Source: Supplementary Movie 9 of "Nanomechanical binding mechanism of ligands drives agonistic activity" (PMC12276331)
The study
The authors compare how human anti-CD40 antibodies and the natural trimeric ligand, CD40L, interact with the human receptor CD40, using force spectroscopy on cells and high-speed atomic force microscopy (HS-AFM) of purified proteins.

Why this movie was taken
It belongs to the HS-AFM series on CD40L. No cells are present: purified proteins lie on mica in buffer and are scanned line by line with a fine tip. There is no fluorescent marker; colour is expected to represent height, brighter being higher. The listed sample is His-tagged CD40L with the soluble extracellular part of CD40. The description mentions blue circles (bound) and white circles (unbound), but none appear in the first or last frame, so this could instead be the neighbouring movie of CD40L alone (Movie 8). No label identifies any structure. Single panel, 10 frames, printed clock 0.000 to 3.501 s (about 0.39 s apart). Scale bar 10 nm.

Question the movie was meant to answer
How do the imaged proteins behave on the surface over a few seconds, and does their arrangement change?

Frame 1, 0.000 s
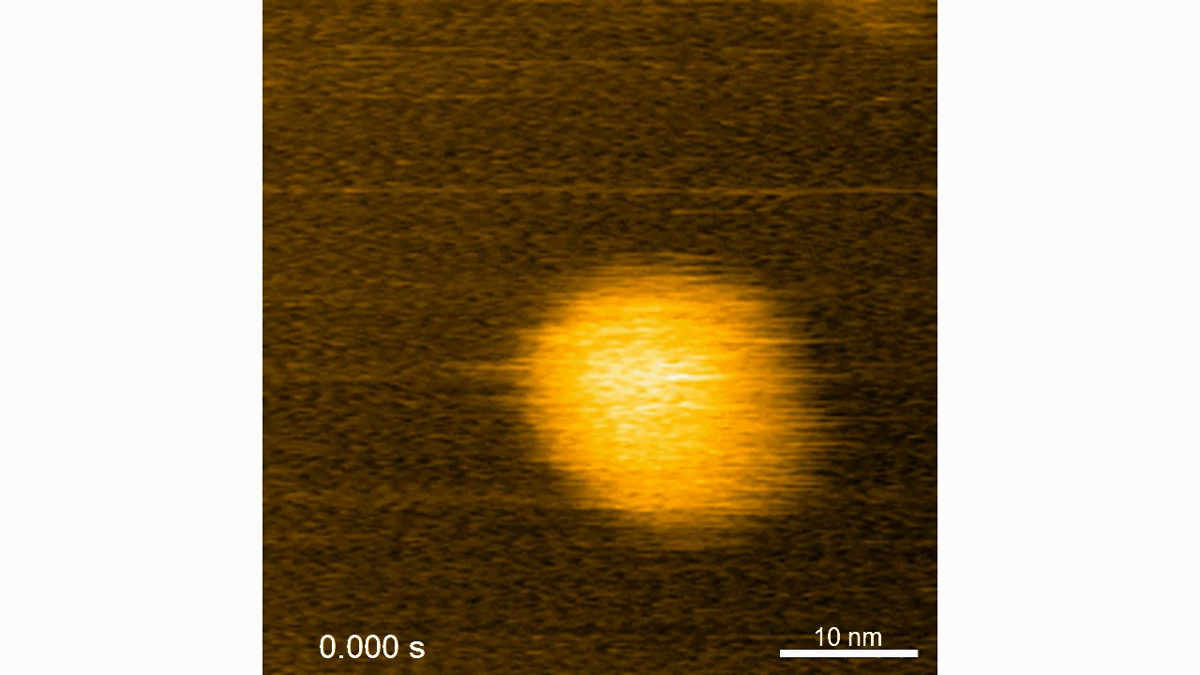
CD40L is a TNF-family ligand, displayed mainly by activated helper T cells, whose three identical subunits pack into a compact trimer. From other work, CD40 receptors on B cells and dendritic cells dock their elongated extracellular parts into the crevices between neighbouring subunits (PMC13526676), so one trimer can gather up to three receptors. That clustering brings their cytoplasmic tails together to recruit TRAF adaptors and start signalling (PMC13222995). Here there is no membrane or signalling machinery. Purified protein rests on mica, and the experiment asks whether the assembly holds together, moves, or gains and loses parts over seconds.

At the start, one protein particle sits well apart from anything else, as a single compact dome about 20 nm across, tallest slightly off centre. A bare CD40L trimer head is only about 6–7 nm wide, and the authors' recording of CD40L alone shows particles of typically 14–15 nm. A tip blunted by adhering CD40 could account for the extra width, but so could a trimer already carrying receptors or a small aggregate, so I cannot assign its composition. No separate subunits or projecting receptor arms are resolved. Its gradual, ragged flank lies on the side where CD40L alone also trails, so late tip landing explains it at least as well as loose protein. A trace of other low material touches the far corner of the mica, more than 15 nm from the particle.

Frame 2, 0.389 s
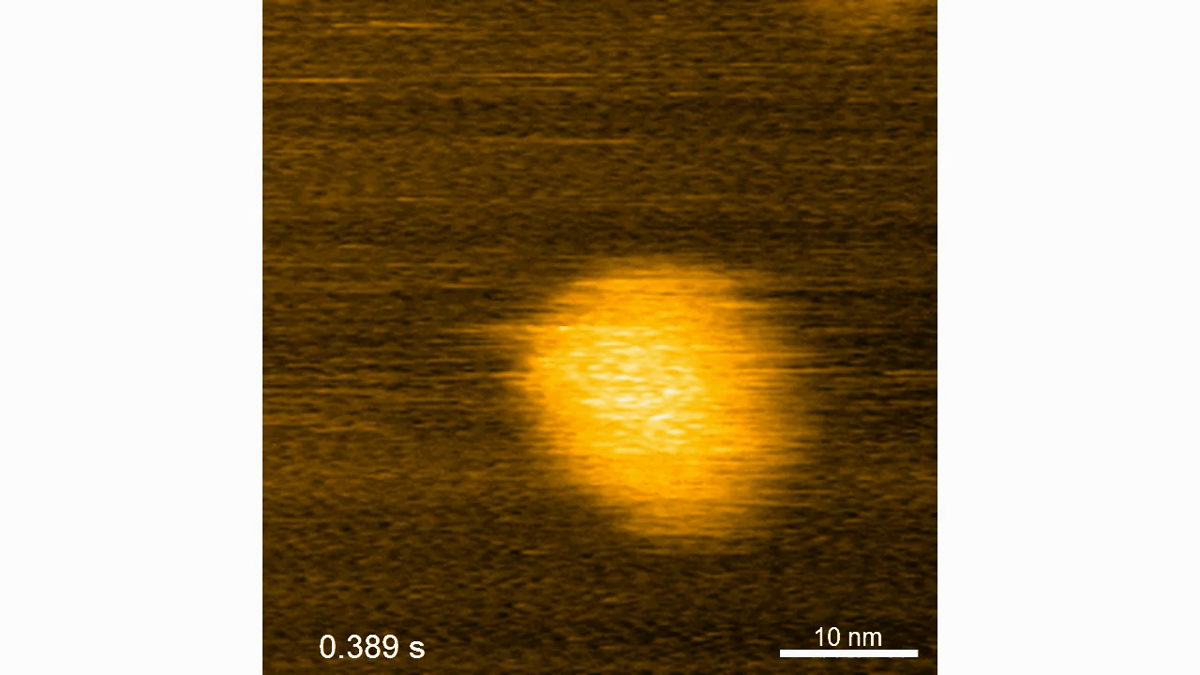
The protein particle keeps its place and its overall size, with no sign of gaining or losing a part. It neither slides across the mica nor splits, so its contacts with the surface, and those holding the body together, outlast this 0.4 s interval. The corner trace also stays put. That fits a stable assembly such as a CD40L trimer, with or without receptor, but a small aggregate would behave the same way.

The changes are subtle: the crest is slightly lower and more even, without covering more of the dome, and the outline tapers slightly more toward one end. The particle may be rocking on its attachment, or flexible segments may be shifting under thermal motion and the tip's taps. However, the high region begins and ends abruptly along scan lines, so a brief change in tip tracking could also produce it. One frame cannot separate these, and I would not call it a conformational change or a binding event.

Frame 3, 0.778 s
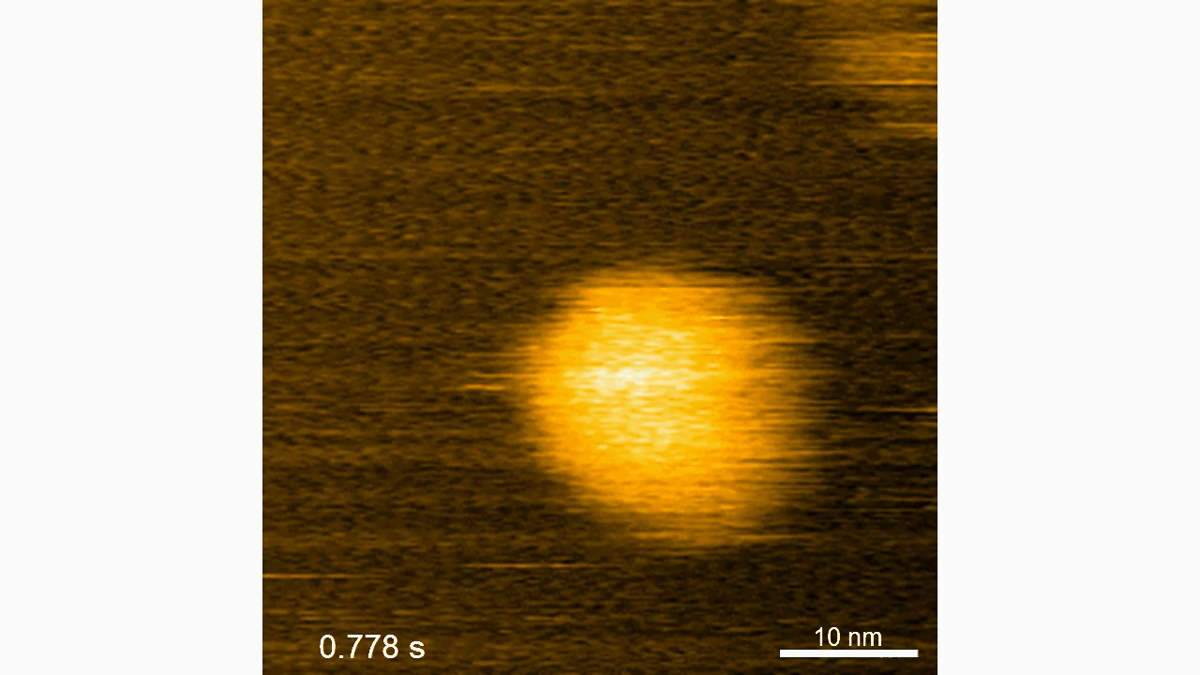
Low protein at the far corner has probably moved further into view, still separated from the main particle by roughly 15 nm of bare mica. A thin trace has touched that corner since the start; now streaky material reaches 6–9 nm in from the corner. Instrument drift is unlikely, because the main particle has not shifted with it. The abrupt breaks between scan lines suggest a loosely adsorbed molecule moving while the tip crosses it. It could be free CD40, another CD40L or an unrelated fragment, and with no contact between the two bodies this is not evidence of binding or release.

The main particle remains anchored and whole. Its crest has regained its height and its outline is rounder, so the earlier flattening and taper now look like reversible flicker, from slight rocking or uneven tip tracking, rather than a lasting conformational change.

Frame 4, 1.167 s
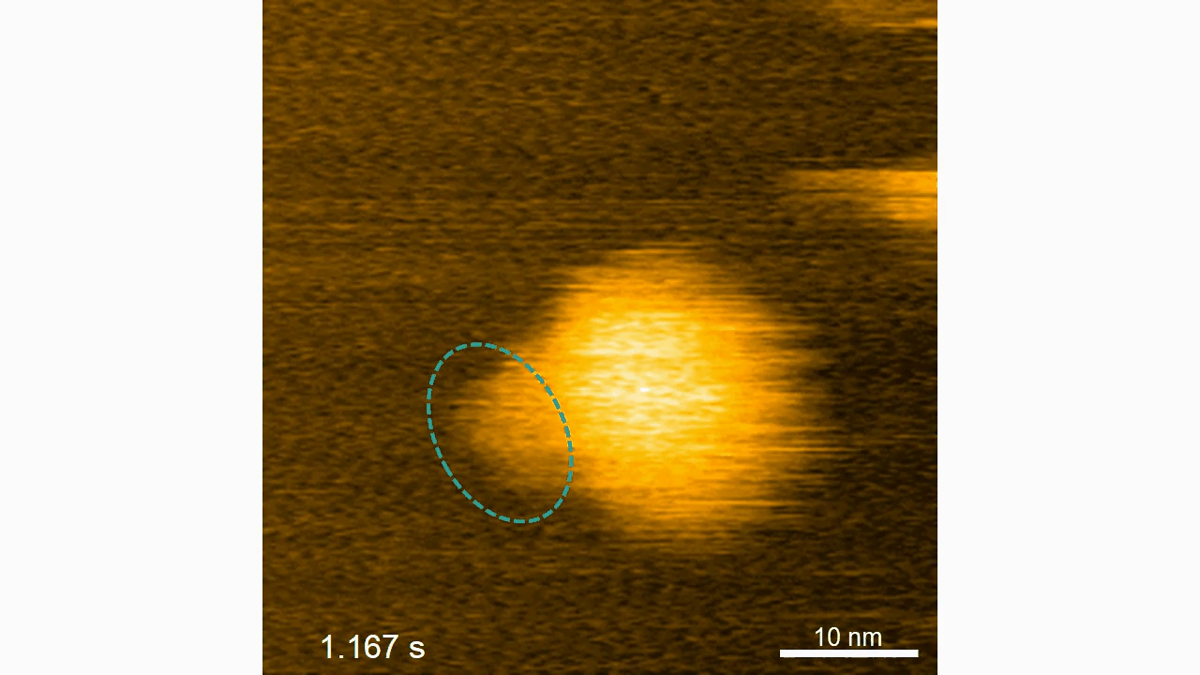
CD40 has probably docked onto the side of the central particle, making the latter the likely CD40L trimer. A lower lobe, about 6–7 nm across, now joins the flank where bare mica lay 0.4 s ago. The authors' dashed bluish ellipse encloses it, matching their "bound" label and settling that this is the CD40L-plus-CD40 sample. Soluble CD40 can self-assemble, and the authors describe "hCD40 assemblies"; a lobe this size could be one receptor or two. It spans many consecutive scan lines and sits on the flank the tip climbs, where CD40L alone stays clean, so late tip landing does not explain it. Still, one frame cannot exclude a loosened part of the particle or nonspecific contact.

The CD40 probably arrived from solution or by fast surface diffusion between scans. On the opposite side, the corner material has drawn back to a trace, while a taller patch lies about 10 nm further along the border, some 9 nm from the trimer. It may be the same loose protein shifted along or a second molecule, and it is unattached. The main body holds its position, so capture did not dislodge it.

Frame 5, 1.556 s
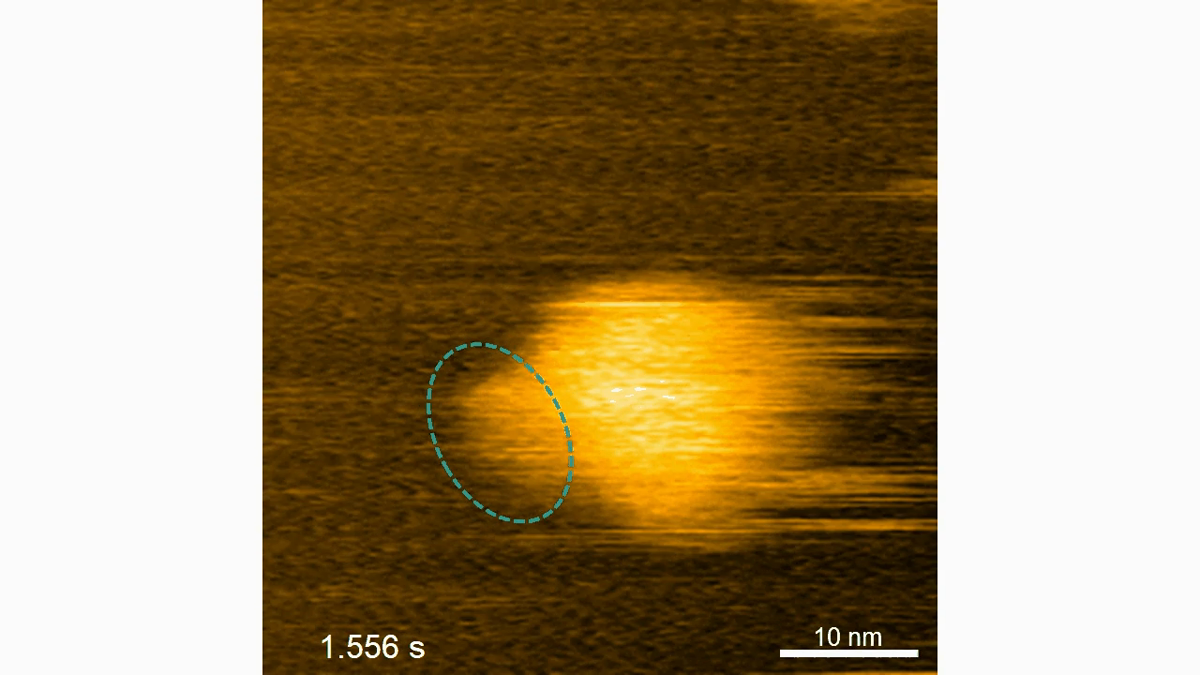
The likely CD40 receptor stays docked on CD40L. The lobe inside the authors' ellipse keeps nearly the same place, reach and modest height through a second full scan, so the contact has lasted about 0.4 s. A passing collision would probably have separated by now, which strengthens the binding reading, although nonspecific sticking or a loosened part of the particle could persist just as long. The trimer body also holds its place.

On the opposite flank, low material now flickers in separate scan lines from the particle out to the border of the scanned area, while the loose molecule seen there has shrunk to a faint trace. That molecule, or another free receptor, may be moving quickly beside the trimer, present under the tip on some lines and gone on others. However, the tip landing late after crossing a tall particle would leave similar streaks on this already ragged side. With no coherent lobe there, I would not count a second receptor as bound.

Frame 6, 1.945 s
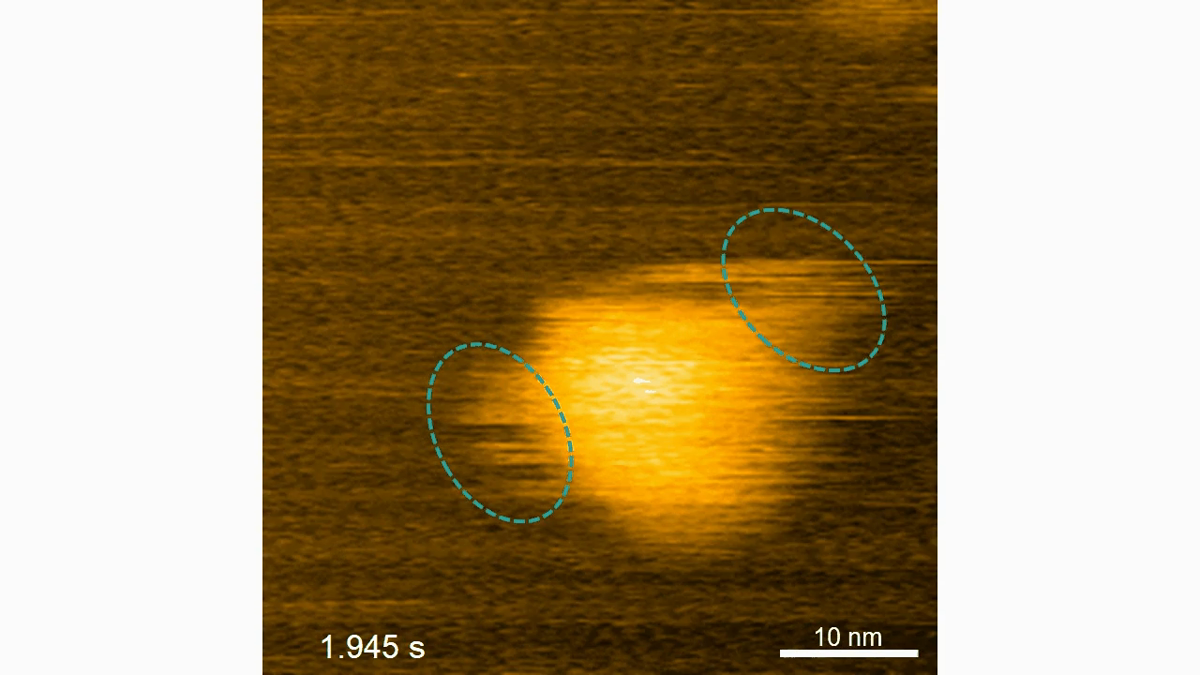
A second CD40 may have joined CD40L, on the flank roughly opposite the first. Low material that was intermittent there 0.4 s ago now fills nearly every scan line at one shoulder of the trimer, inside a second "bound" ellipse, while the streaks lower on that flank have mostly cleared. Two occupied faces would suit a trimer with three equivalent grooves, although the marked sites lie about 150° apart rather than 120°, which needs a tilted trimer or flexible receptors. The patch last seen faintly at the nearby border, about 10 nm away, is gone and could be what was captured, but its path was not imaged. I lean on the authors' label here, because the tip leaves the particle on this side and CD40L alone sometimes trails a similar tail.

The first CD40 still touches the trimer but looks less settled. Its lobe is cut by scan lines showing bare mica, mainly in its lower half, as though its free part swings or lifts between tip passes. That could be ectodomain flexibility or a weakening contact, and it is not yet release.

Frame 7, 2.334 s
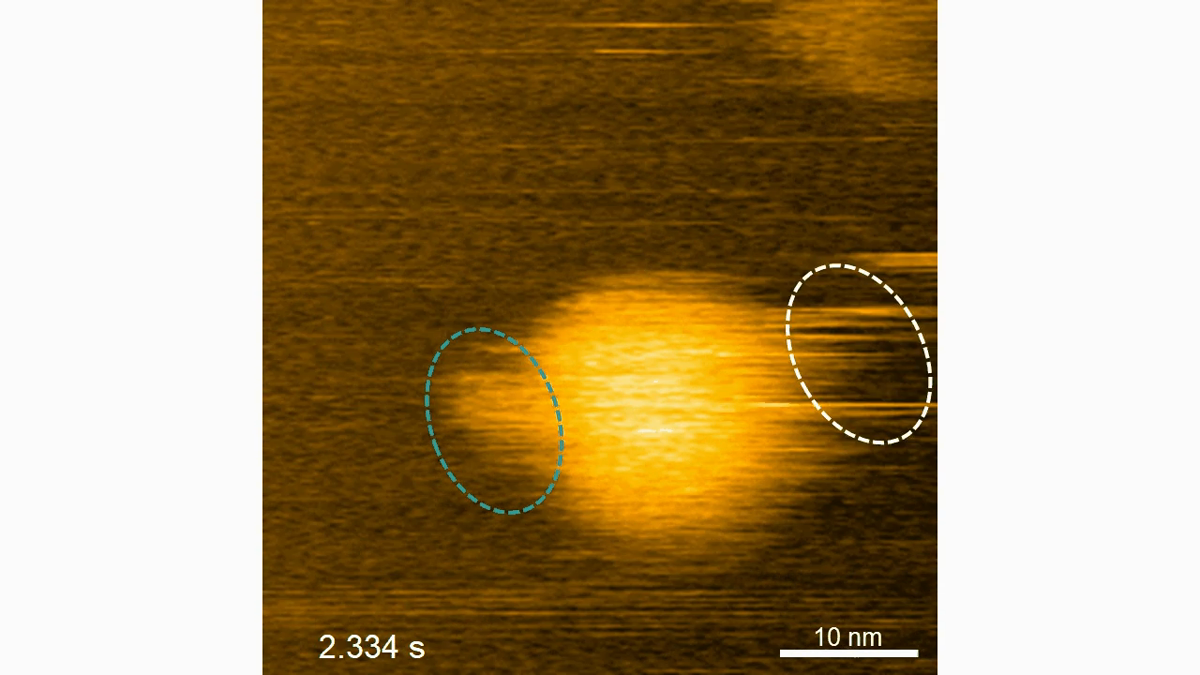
CD40L has probably lost its second CD40, or holds it only fleetingly, while keeping the first. The coherent shoulder has broken up and the trimer's edge is rounder, but separate single-line streaks still cross much of that place and run outward, some to the border. The authors' "unbound" ellipse lies about 6 nm from their earlier "bound" one, just outside the trimer, as if marking the freed molecule rather than the empty site. A receptor moving nearby too fast to be imaged whole would look like this, and so would late tip landing. The coherent contact filled just one scan, so if real it lasted under about 0.8 s. It may have been weak or incompletely docked, or the tip may have knocked it off.

The first CD40's lobe is continuous again in its upper part, with contact now spanning about 1.2 s. Its earlier breaks therefore look like flexibility rather than impending release. The sites seem to exchange receptors independently. On a cell, the membrane would keep a released receptor close enough to rebind; a soluble one can drift away.

The low material at the far corner, never absent for long, has advanced about 7 nm into view again without touching the trimer.

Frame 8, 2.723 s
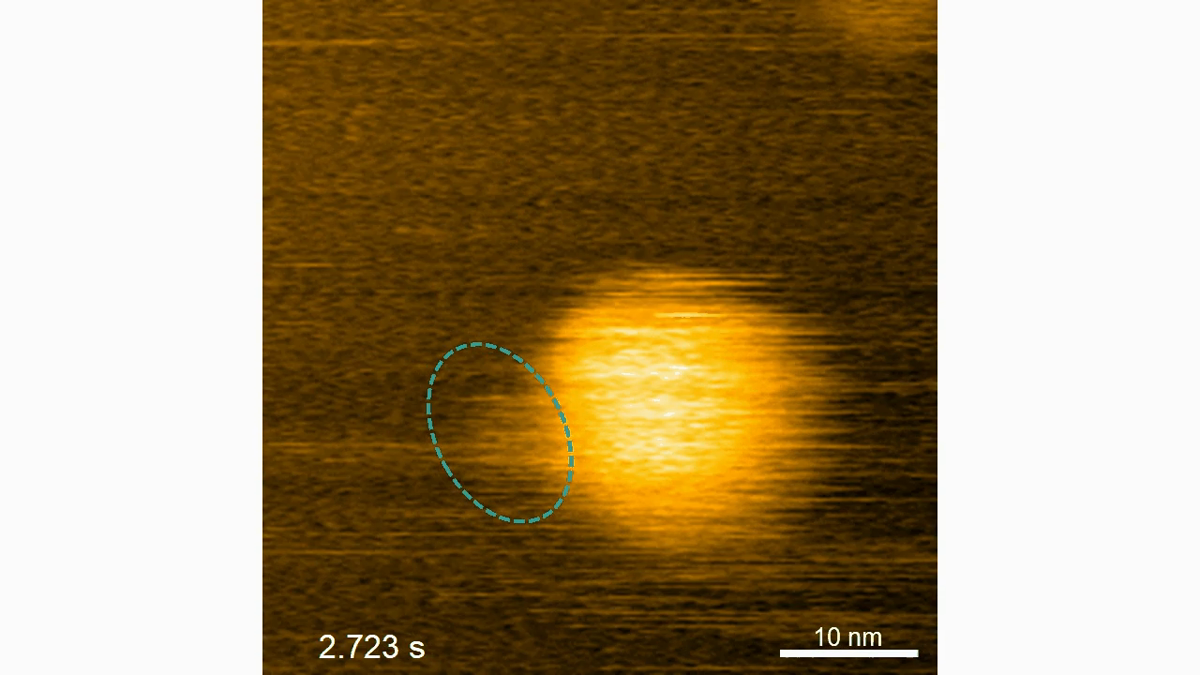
The first CD40 receptor probably still holds onto CD40L, but less steadily, while the second site stays empty. Inside the remaining "bound" ellipse the lobe has become lower and streakier, and its strongest part sits slightly further along the flank. The trimer beside it looks no lower, so a simple loss of height contrast does not explain the fading. The receptor's free end may be swinging between tip passes, or its contact may be loosening. A similar break at 1.945 s healed by the next scan, so this is not release, and the contact now spans about 1.6 s if it is one molecule throughout.

At the second site, the long streaks toward the border have mostly gone, so the released receptor has probably diffused away rather than rebinding. The short fringe left on that flank could be late tip landing. The separate body at the far border has largely withdrawn, so it was mobile too, while CD40L itself remains anchored.

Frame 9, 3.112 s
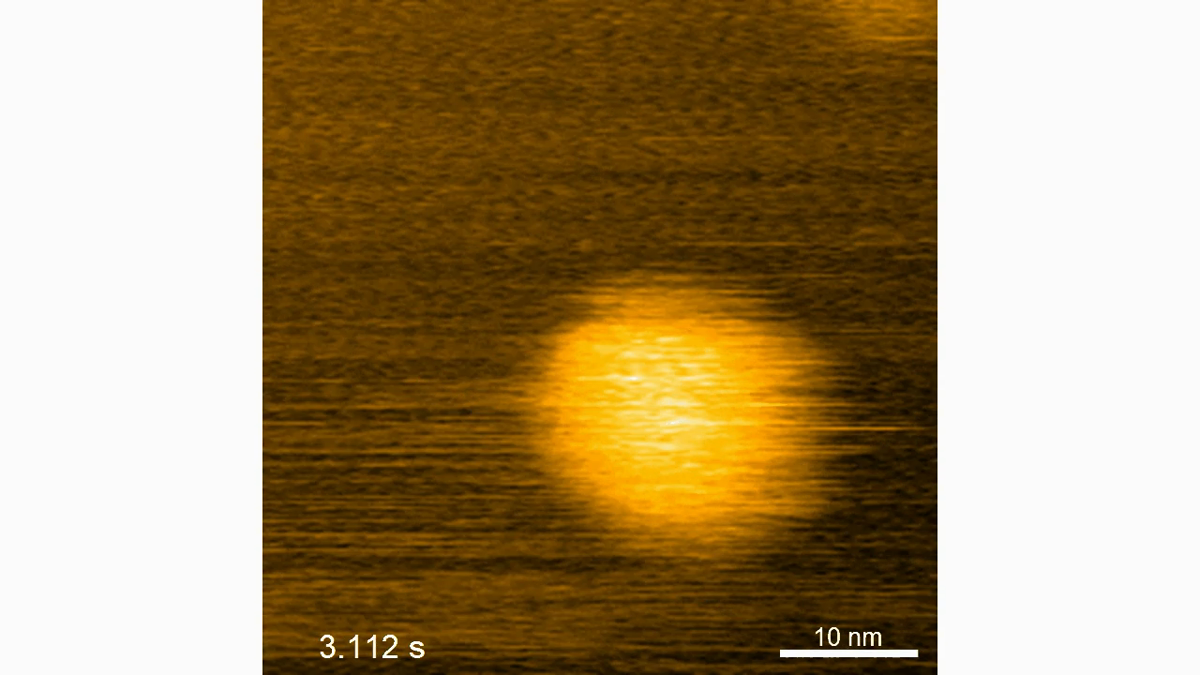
The first CD40 has probably let go of CD40L, leaving the trimer with no clearly docked receptor. The lobe that was low and streaky on that flank is gone, the trimer's edge there is rounded, and the authors' "bound" ellipse has disappeared without an "unbound" one replacing it. The fading at 2.723 s, which I was reluctant to read as loosening, now looks like a possible prelude to release.

If one molecule was bound throughout, it was seen for about 1.6 s and stayed less than about 2.3 s, longer than the second contact's single scan. Two events cannot give a rate, and tip taps may hasten release. Thin streaks now cover the mica beyond the vacated flank, but they run just as strongly to the border as beside the trimer, so uneven tracking explains them better than one freed receptor. The vacated edge is no more uneven than before docking, so nothing suggests a receptor still folded against it. CD40L itself stays attached and whole, displaced only 1–2 nm from where it began, which could be slight rocking or instrument drift.

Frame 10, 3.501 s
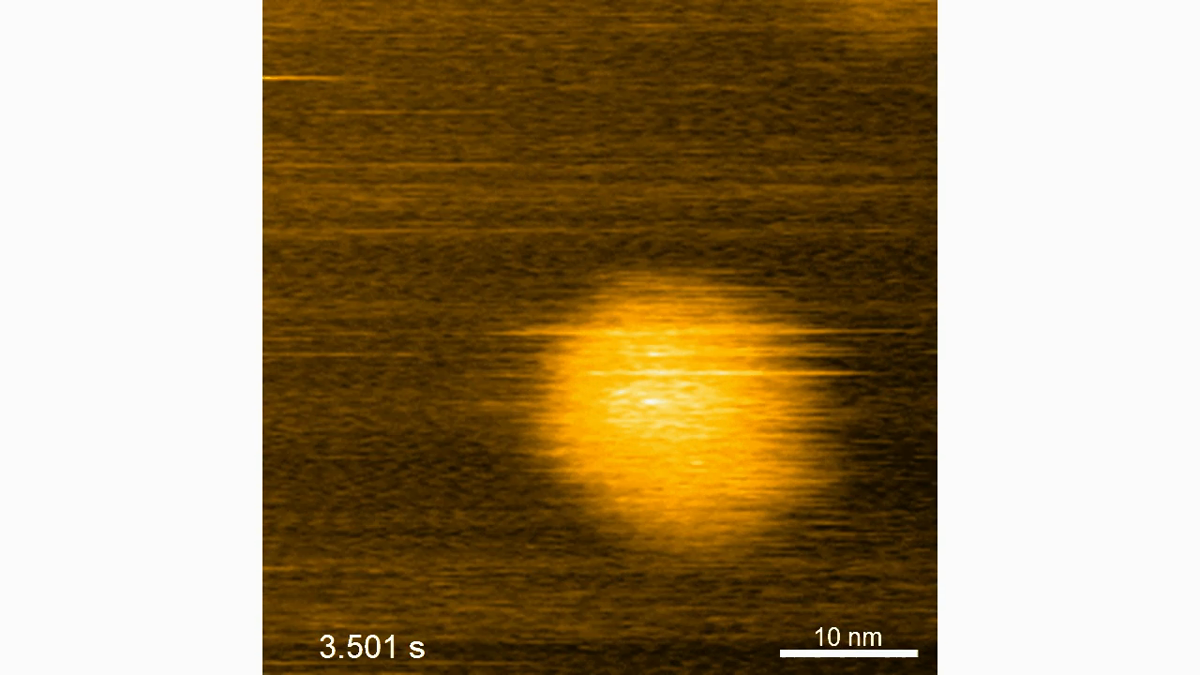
CD40L stays without a clearly docked receptor for a second scan, which supports the release of the first CD40. No lobe has re-formed on the vacated flank, whose edge matches its state before docking, so the freed receptor has probably diffused away. The thin streaks over the mica beyond have mostly cleared, as expected if they came from a brief spell of uneven tracking. Two sharp lines cross the trimer and overshoot its edge; each lasts only a line or so, fitting a tip-tracking error or a fleeting molecule, not a docked receptor.

The trimer ends much as it began: attached, whole and about 20 nm across, though shifted 1–2 nm and with a smaller crest. Over 3.5 s, the movie is best read as a stable ligand sampling CD40, with one contact held for over a second and a second, less certain one seen clearly in a single scan. Tip forces and the absence of a membrane mean these dwell times need not match those on cells.

